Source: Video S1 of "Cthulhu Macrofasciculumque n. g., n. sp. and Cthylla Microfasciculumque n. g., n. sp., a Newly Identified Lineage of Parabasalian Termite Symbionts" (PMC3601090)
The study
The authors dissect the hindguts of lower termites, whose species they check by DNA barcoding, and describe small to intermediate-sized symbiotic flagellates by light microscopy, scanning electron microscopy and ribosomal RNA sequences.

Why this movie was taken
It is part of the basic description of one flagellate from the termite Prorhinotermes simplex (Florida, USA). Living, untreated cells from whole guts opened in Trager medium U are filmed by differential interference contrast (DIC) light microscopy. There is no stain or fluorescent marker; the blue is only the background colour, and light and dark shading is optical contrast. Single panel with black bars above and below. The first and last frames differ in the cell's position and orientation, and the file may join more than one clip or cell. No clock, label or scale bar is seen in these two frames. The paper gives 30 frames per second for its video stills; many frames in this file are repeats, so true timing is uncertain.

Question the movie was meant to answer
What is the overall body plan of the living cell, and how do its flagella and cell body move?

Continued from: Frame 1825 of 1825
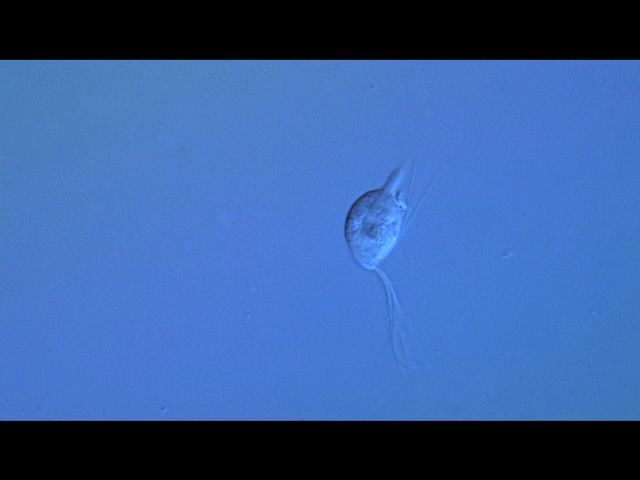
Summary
These parabasalian flagellates move by sweeping a group of anterior flagella backward along one flank and then unfolding it forward again. Dynein-driven bends probably travel from base to tip. The movie joins at least four clips, probably of several cells (new clips at frames 145, 581 and 905). At a nominal 30 frames per second it lasts about 61 s, but repeated frames make the true rate uncertain.

The first cell (1–141) beat about every 20 frames, advanced with each rearward sweep and stalled or slipped back on recovery. The second (145–577) mostly turned away from the flank its flagella swept, with several beats that nearly cancelled. The third (581–901) beat every 20 to 22 frames and rocked, with recovery undoing most of each rotation. The fourth (905–1825) circled nearly four times in one sense, through 23 sweeps about 39 frames apart. It rested with its flagella against the body after each sweep, and recovery returned only part of the turn. Flagella bundled at full reach and fanned apart in between, so coupling was loose. The tail stayed stiff, consistent with a projecting axostyle.

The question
The movie answers this largely. The body plan is clear in outline: a teardrop-shaped cell with flagella emerging from the apex and a tapered tail at the opposite end (frames 205, 581, 1825). A straight internal line running into the tail supports an axostyle. Flagella reach forward as a tuft, bend first near their bases, sweep back widely splayed along a flank, and return through a hairpin held close to the apex (frames 117, 1233, 1577, 1817). This difference in drag can give net movement where viscosity dominates. The body advances, rocks or turns with each sweep. It does not undulate, although the apex changes outline and the body tilts or rolls with the beat. Flagellar number, the origin of the rear-directed strands and the nucleus remain unresolved. Beat periods are certain only in frames, and flow or stage motion obscures swimming speed.

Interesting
1. Several fine strands lie beside the tail while the anterior bundle reaches forward, in beat after beat of the fourth cell (frames 969, 1053, 1353, 1825) and at times in the second (433). They could be a separate rear-directed flagellar set or anterior flagella held back. I am fairly confident that there is more than one strand, but not of their origin. Scanning electron microscopy, tubulin staining and high-speed imaging would show where they insert.

2. In all four clips the flagella sweep toward the same side, the left when looking from tail to apex in the image. The fourth cell circles and the third only rocks because recovery undoes different shares of each turn. A built-in off-axis insertion could explain the shared side; a strand joined to the third cell's tail tip (frames 641–661), or adhesion, could explain its lack of turning. The other flagellate filmed for this study also circles. My confidence is moderate, since four cells may simply lie on the same face. Tracking many free cells in deeper chambers, with tracer beads, would separate cell behaviour from flow.

3. The apex draws out when the tuft reaches forward and, in some beats of the third cell, becomes a short finger that folds away as the sweep proceeds (frames 633, 789–797, 829–837). The front may be pliable and pulled by the flagella, but rolling or looped flagella could mimic this. My confidence is low to moderate. High-speed, multi-plane imaging with a membrane dye would test it.

